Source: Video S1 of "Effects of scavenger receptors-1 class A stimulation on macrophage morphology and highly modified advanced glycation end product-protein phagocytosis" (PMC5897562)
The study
The authors add advanced glycation end-products (AGEs, here sugar-derivative-modified bovine serum albumin) to cultured RAW264.7 mouse macrophage-like cells. They ask whether and how the cells handle these proteins and which cell-surface receptors are involved, using flow cytometry, confocal and electron microscopy, and live imaging.

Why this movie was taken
It is the live-imaging record for one AGE type, AGE-2 (glyceraldehyde-derived), at 200 µg/ml, at 37°C under 5% CO2. Green is Alexa Fluor 488 attached to AGE-2. Red is most likely the membrane dye PKH26, as in the paper's matching confocal experiment; the available part of the movie legend does not confirm this. Z-stack fluorescence is overlaid on phase contrast in a single panel. Elapsed time is printed at bottom right, from 0h00m to 3h30m, over 43 frames (about 5 min apart if evenly spaced). The scale bar has no printed length; it is given as 50 µm for stills taken from this movie.

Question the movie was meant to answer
Over several hours with AGE-2, what happens, if anything, to the shape and behaviour of the cells, and where is the green signal relative to them?

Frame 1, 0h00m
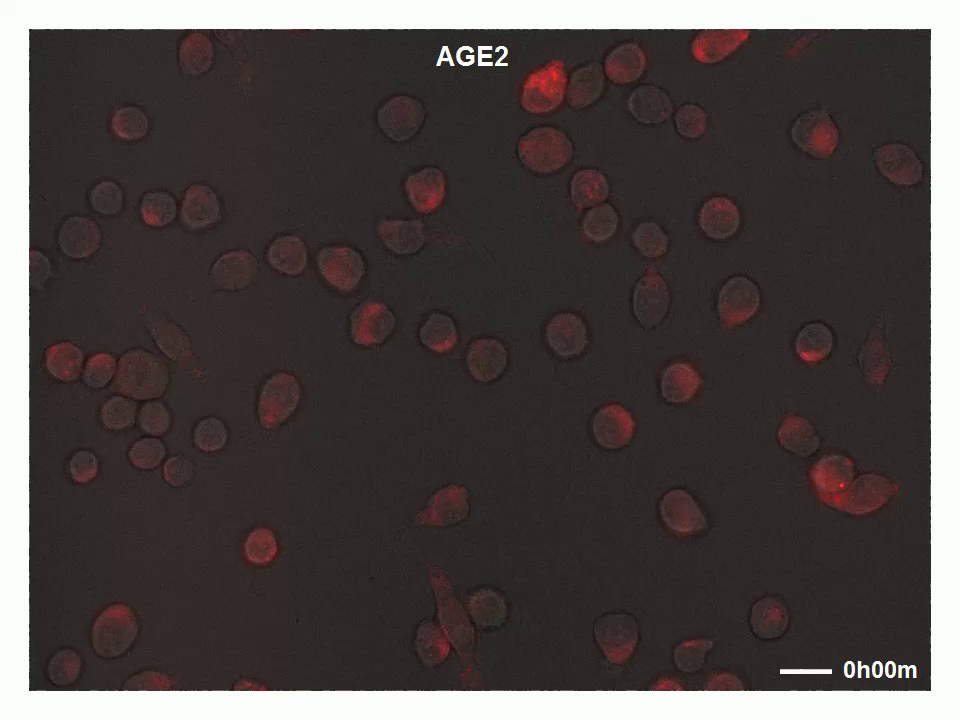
RAW264.7 cells are a mouse macrophage-like line that adheres, extends and retracts actin-driven protrusions, and constantly takes in membrane and fluid. In macrophages generally, scavenger receptors bind modified proteins and carry them into endosomes and then lysosomes for degradation, while RAGE, another AGE receptor, mainly signals. This experiment offers the cells glyceraldehyde-modified albumin (AGE-2) and asks whether the labelled protein stays outside, sticks to the surface or enters, and whether the cells change shape or movement in response.

At the start the population is mostly compact and weakly spread: most cells are round or oval, alone or in small contact groups, and only a few are spindle-shaped or drawn out into a tail. The membrane dye, probably PKH26, varies between cells and often concentrates on one side. That could reflect internal membranes gathered beside the nucleus or locally folded surface membrane; the overlay cannot separate these. A few cells hold brighter patches, consistent with dye already carried inward by ordinary membrane turnover.

No AGE-2 signal is detectable on or inside the cells, so little has yet accumulated. This gives a baseline for later binding or uptake, but the rounded shapes cannot yet be attributed to AGE-2.

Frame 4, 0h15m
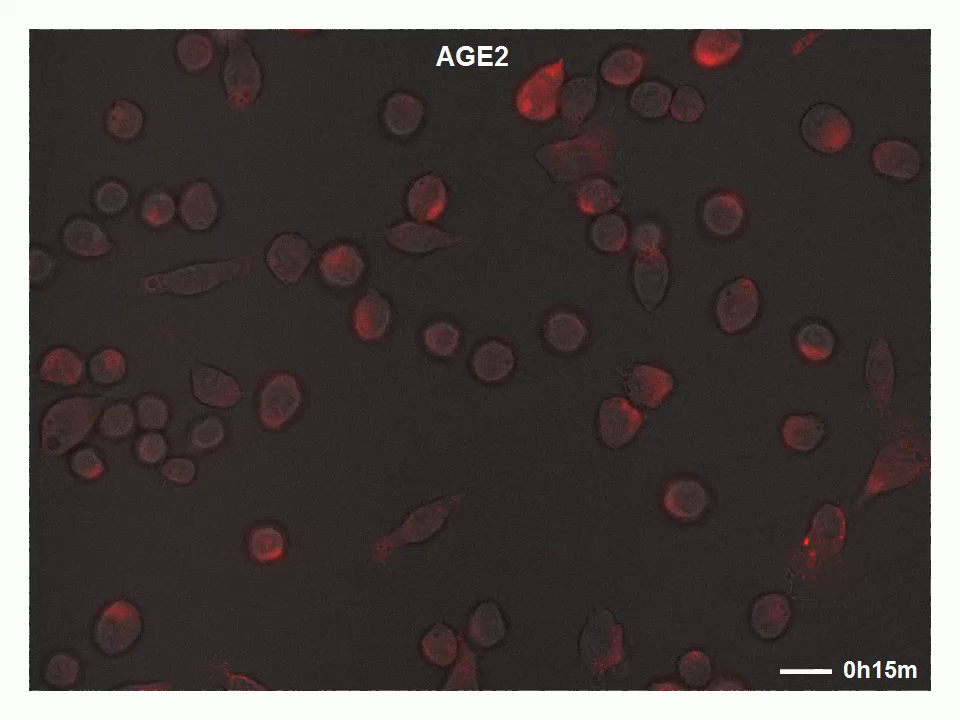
A subset of the macrophages has begun to spread and migrate, while many neighbours stay round and nearly in place. One round cell beside the brightest cell flattens abruptly into a broad, angular sheet late in the interval, and another draws out into a long spindle. A touching pair separates within about five minutes, one member spreading as it leaves. Two other cells come into contact, one with a ragged fringe of fine projections. Changes this fast fit actin-driven protrusion, new adhesion and myosin-driven retraction rather than growth. The fringe could be exploratory filopodia or retraction fibres.

Several elongated or spread cells show round, vacuole-like bodies, possibly macropinosomes, though their contents are unknown. The membrane dye stays concentrated on one side even in some stationary cells, so this asymmetry alone does not mark migration.

AGE-2 is still not detectable on or in the cells. The motility therefore precedes visible accumulation; it could be an early receptor response, but recovery from handling or ordinary RAW264.7 behaviour would look the same without an untreated control.

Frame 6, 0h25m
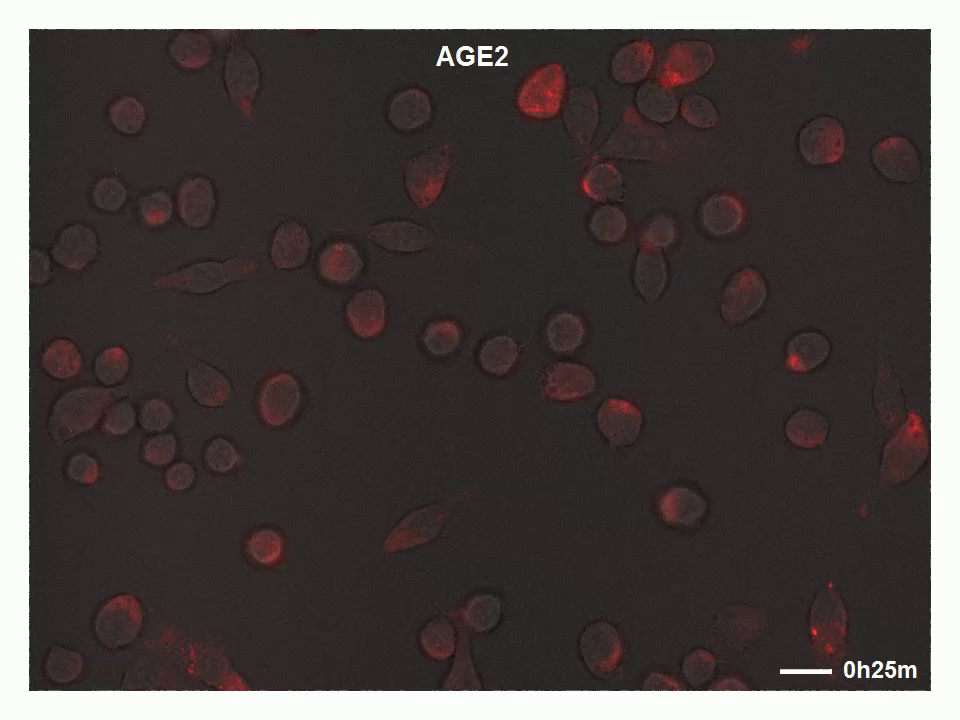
The motile macrophages now show polarity: they crawl behind a ragged, lacy front and pull in their rear. The fringed cell that touched a neighbour broadens its fringe, then moves steadily off on that side by nearly two cell widths. The cell with bright membrane-dye spots likewise travels toward its ragged edge. This favours an actin-driven, probably ruffling front over retraction fibres. The ring-like outlines in these fringes could be macropinocytic cups, but closure is not resolved.

At the field's edge, a spread cell's tail stretches thin and is gone within about five minutes. The cell body becomes compact, leaving a dye-positive speck near the former tip, probably membrane torn from a persistent adhesion. Another round cell flattens into a thin sheet and remains spread.

Many neighbours stay rounded. AGE-2 remains undetectable, so the bright membrane-dye spots are not evidence of AGE-2 uptake, and what triggers the movement remains open.

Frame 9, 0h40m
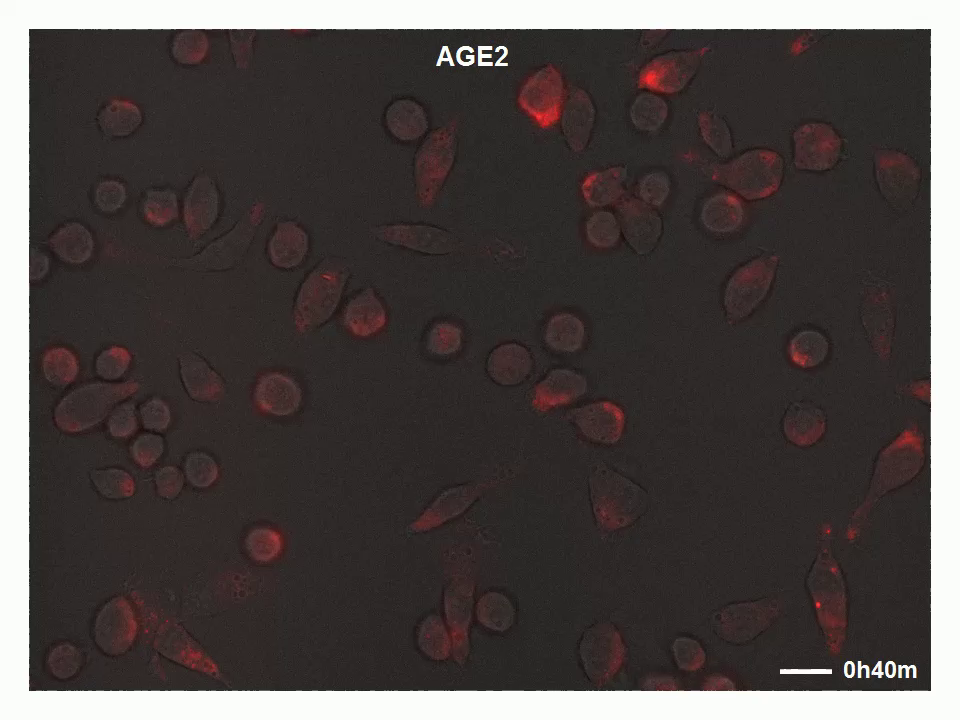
Spreading is recruiting more macrophages and proves to be reversible, part of a crawling cycle rather than a one-way flattening. The cell that became an angular sheet near the brightest cell thins further as it travels away. By 0h40m it has gathered into a thick body beside a round neighbour, trailing a narrow dye-positive tail, as expected if the front advances first and myosin contraction then pulls the body up. Two formerly round cells join in: one flattens within about five minutes and shifts roughly a cell width, while another becomes a spindle beside its neighbour.

Several spindles now carry a thin, lacy fan well ahead of the body, and at least two advance toward it, supporting the idea that these are leading edges. The fans' ring-like outlines are probably ruffles or macropinosomes, which would take in fluid, but no closure or inward transport is resolved.

AGE-2 remains undetectable even in these active cells, so motility alone has not produced visible accumulation. Many round cells barely move, and no untreated control shows whether AGE-2 drives the change.

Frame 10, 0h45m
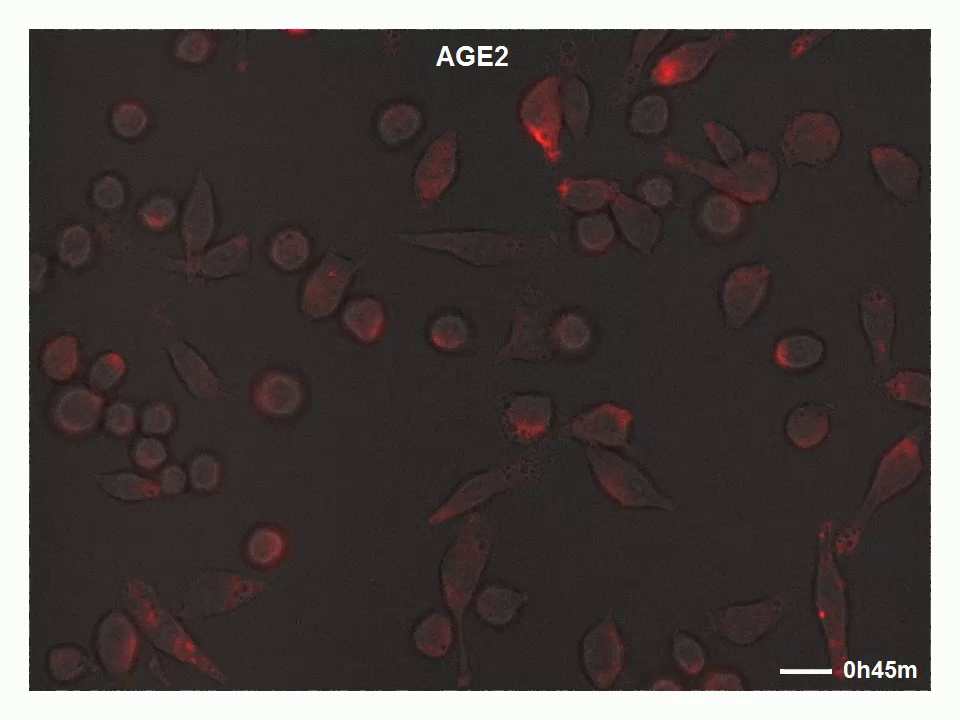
The lacy fans prove to be leading edges: in at least three spindle-shaped macrophages, the body has moved into the area its fan covered five minutes ago. One of them leaves a long, thin tail, so protrusion leads while the rear stays attached and probably awaits myosin-driven pulling. Ring-like bodies now sit within these advancing fronts, which fits vacuoles or macropinosomes somewhat better than surface folds alone, though their closure is not seen.

Another previously round cell flattens into a thin, angular sheet beside a round neighbour. Others do the reverse: an elongated member of the left-hand cluster rounds up, and a very long spindle shortens next to another cell. Spreading and contraction thus run in parallel, unsynchronised between cells.

The brightest cell pulls its dye-rich side into a narrow tip; whether this is front or rear is unclear. AGE-2 is still undetectable, so these shape cycles do not yet coincide with visible uptake.

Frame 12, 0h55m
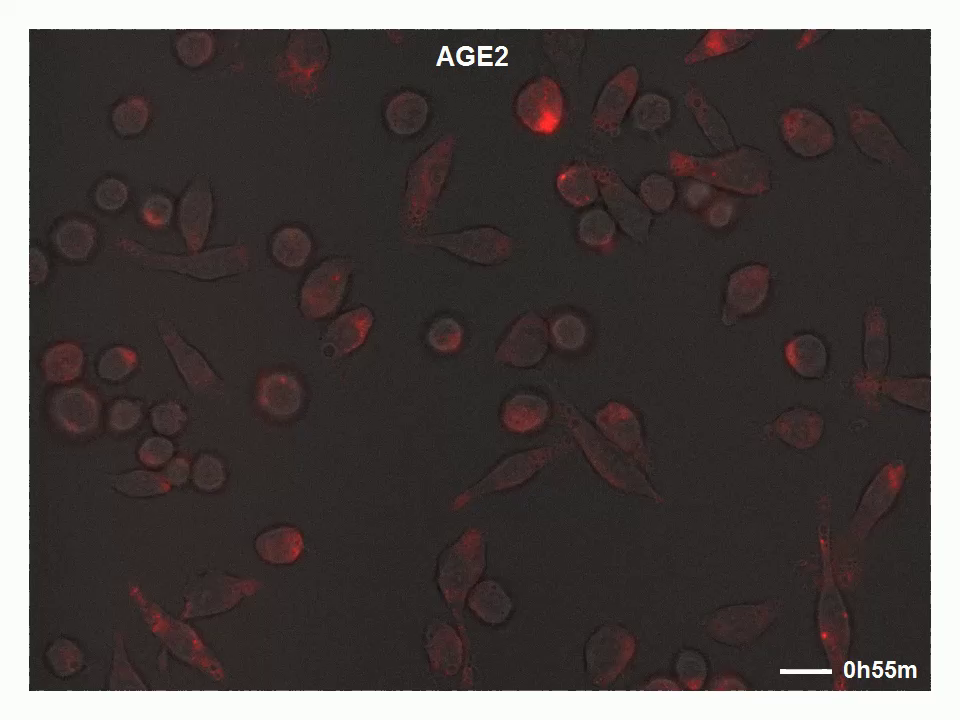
One round macrophage divides, beside the cell with a broad body and thick process. It is large and round at 0h45m, two-lobed at 0h50m, and a touching pair of distinctly smaller round cells at 0h55m. This speed and halving fit cytokinesis, in which an actomyosin ring pinches the cell in two, although chromosomes are unlabelled. At least some round cells are therefore probably in mitosis rather than merely unspread, and the population is still proliferating.

Elsewhere contraction is prominent. The brightest cell withdraws its dye-rich tip into a rounded body without travelling that way, so the tip was not a productive front. The fringed cell beneath the angular sheet loses its fringe and rounds up, while the sheet itself thickens into an oval. The long central spindle pulls in its lacy end without its body following, so my earlier claim was too general: a fan can lead migration or collapse. A neighbouring spindle nevertheless extends a new lacy process.

AGE-2 remains undetectable on or in the cells.

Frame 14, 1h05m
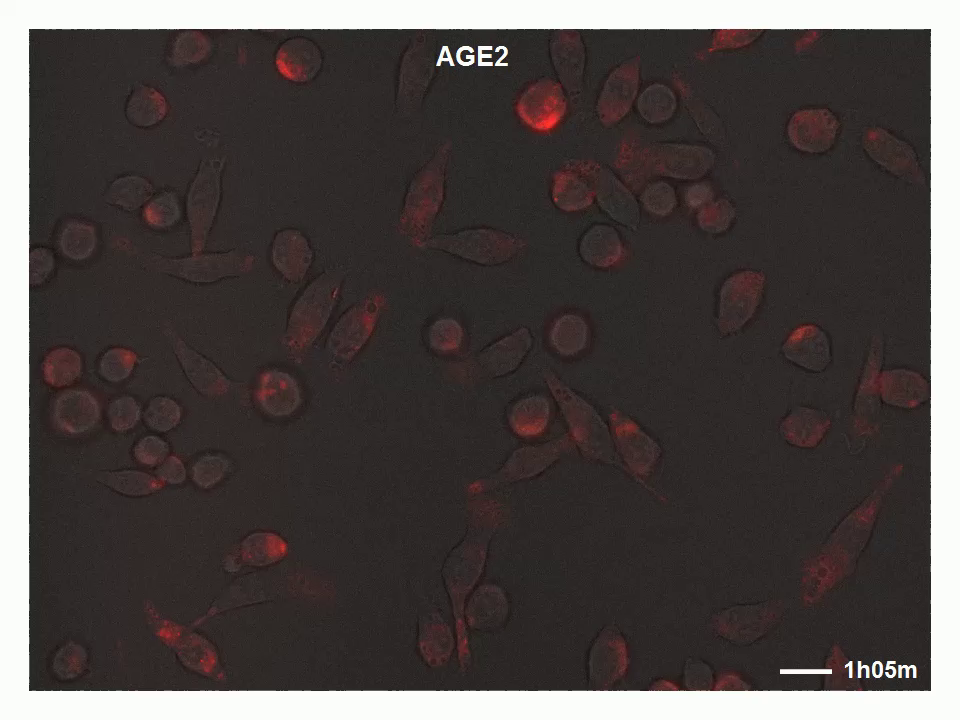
Fan extension and body pulling now combine into directed crawling in more macrophages. The broad cell beside the division spreads its lacy, ring-filled end into a wide sheet while drawing its body and rear toward it. One lower-right cell moves into its earlier fan area, and a central spindle advances behind its lacy end, trailing a long, thin tail. The spindle below it, which had pulled in its fan and kept a compact, dye-rich tip, puts out a new fan by 1h05m, although its body has not yet moved. Its withdrawal was therefore a pause in protrusion rather than a collapse, probably while actin protrusion and adhesion were re-established.

A round cell near the upper edge becomes a moving spindle within ten minutes. Nearby, a fringed cell does the opposite: it withdraws its fringe and rounds up with a bright dye crescent, suggesting that folded surface membrane can contribute to dye asymmetry. One of the presumed daughters spreads slightly while the other stays compact, as expected of early postmitotic re-adhesion.

AGE-2 is still undetectable on or in these active cells.

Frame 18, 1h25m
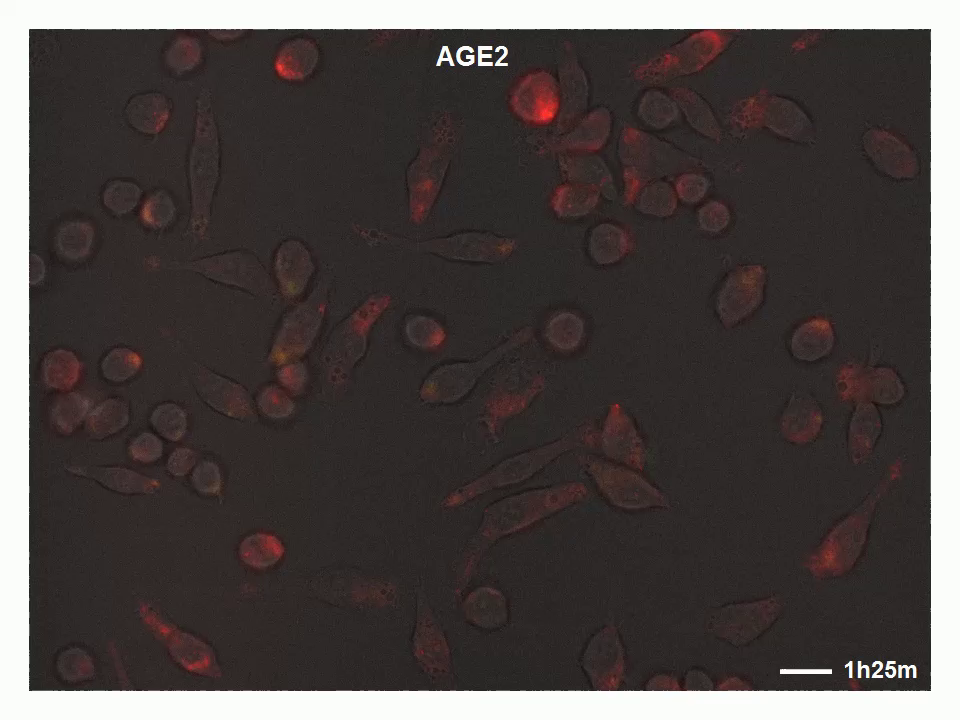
AGE-2 now becomes detectable in the macrophages. It first overlaps the membrane-dye crescent of one isolated round cell at 1h10m; by 1h15m that patch is brighter, and fainter ones appear in a few other cells, including an elongated cell touching a newly divided pair. The isolated cell's patch dims by 1h20m and partly returns by 1h25m, so these early signals fluctuate, perhaps as clusters move or leave focus. At 1h25m small one-sided patches mark several round and elongated cells. Patches rather than an even rim suggest protein gathering in endosomes or lysosomes beside the nucleus, probably after receptor-mediated or fluid uptake; surface clusters remain possible because the overlay merges depths. Many crawling cells still show none, so accumulation does not simply follow motility, which began well before it.

The round cell with bright dye spots divides by 1h10m into two smaller cells that stay together, so cells still proliferate in AGE-2.

Shape cycling continues. A central round cell stays compact until 1h20m, then flattens into a ragged sheet within five minutes. An upper-right round cell polarises, extends a ring-filled fan and shifts toward it. The lower-central spindle's body follows its fan, trailing a narrowing tail.

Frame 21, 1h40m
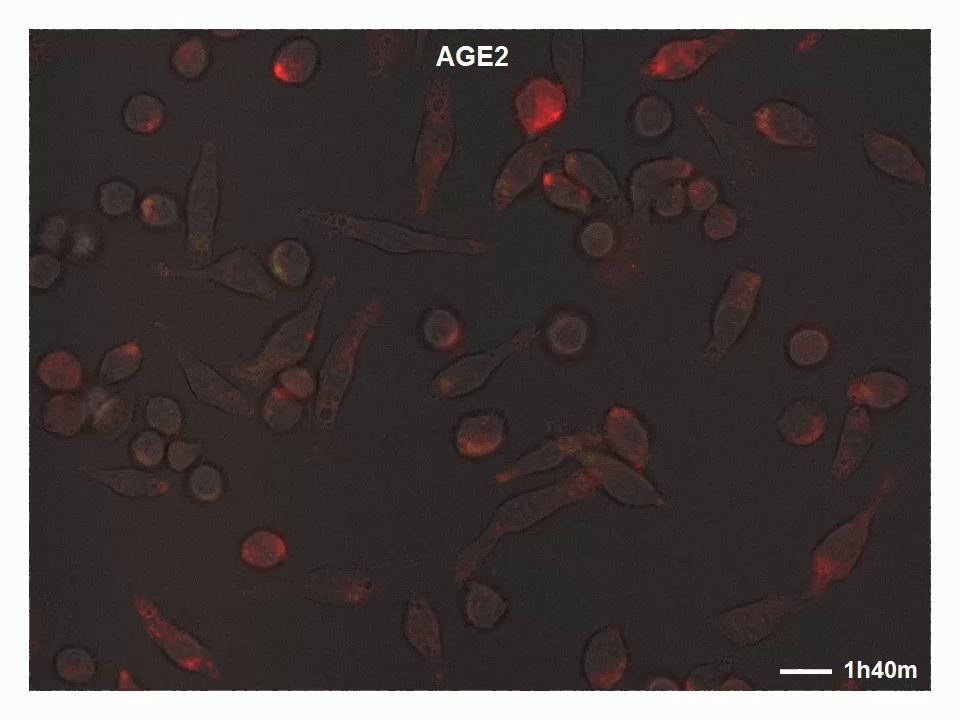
AGE-2 remains faint but is now recognisable in more macrophages, still mostly as one-sided patches overlapping membrane dye. In the extending cell right of centre and the central spindle, the patch lies opposite the growing process or ring-filled front. This suggests cargo collected in endosomes away from the leading edge, or surface clusters swept rearward. A round cell on the left instead shows a peripheral crescent, so internalisation is not established.

Accumulation does not require sustained spreading: the central ragged sheet rounds up within five minutes and then shows a patch, and the upper-right fringed cell does the same. Movement also continues, as the central spindle advances behind its front. A triangular cell withdraws one arm by 1h40m while the opposite arm spreads into a thin fan, probably as one actin-rich front outcompetes the other.

A round cell near the left edge becomes two smaller bodies by 1h35m, probably another division.

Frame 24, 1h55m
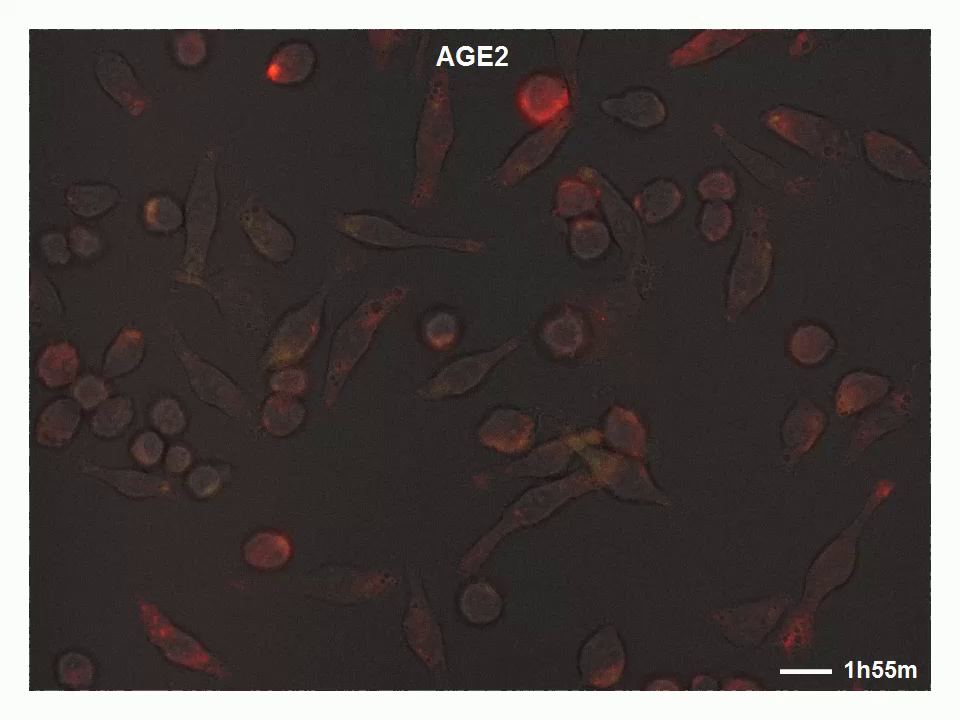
AGE-2 signal persists and becomes clearer in some macrophages as they reshape, still as discrete patches rather than an even rim. The left-hand round cell that carried a peripheral crescent elongates within ten minutes and now holds the signal toward one end. This is consistent with endosomes regrouping as the cell polarises, though surface clusters being swept along would look similar.

Two cells test the idea that cargo sits away from the front. In the upper cluster, an oval cell extends into a spindle with a lacy leading process and keeps its patch at the opposite end. But the isolated cell right of centre withdraws its lower process by 1h45m, then builds a ring-filled front at the formerly AGE-2-rich end, with signal remaining nearby. Patch position therefore does not reliably mark the rear, probably because protrusion can reverse faster than cargo relocates.

Other round cells polarise too, so motility continues alongside accumulation, while several cells still show no AGE-2.

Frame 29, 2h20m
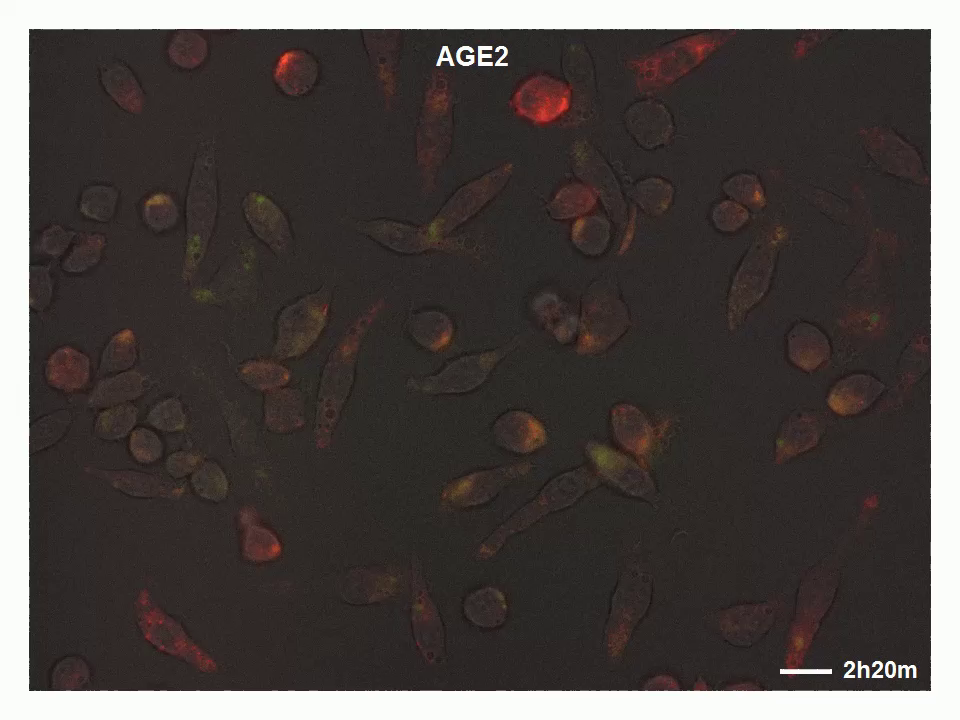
The macrophages are now accumulating AGE-2 broadly. By 2h20m patches are brighter and present in more cells, both rounded, nearly stationary ones and spindles, so uptake or binding does not depend on crawling. In the upper-left spindle, its thinly spread neighbour and the nearby oval cell, AGE-2 resolves into small puncta distinct from the membrane dye, some in the vacuole-filled end. This favours endocytic vesicles, though the merged depths still leave surface clusters possible.

Patch brightness partly follows shape. The thin sheet beside a central round cell contracts into a thick body by 2h10m, and mixed AGE-2 and membrane-dye signal concentrates at one tip, probably because vesicles crowd together as the cell thickens. Conversely, the upper-right cell crawls behind its ring-filled front and flattens, leaving only sparse puncta.

That central round cell becomes two small bodies at 2h15m, then a knobbly cluster. This could be division with blebbing or apoptotic fragmentation; one cell does not indicate AGE-2 toxicity.

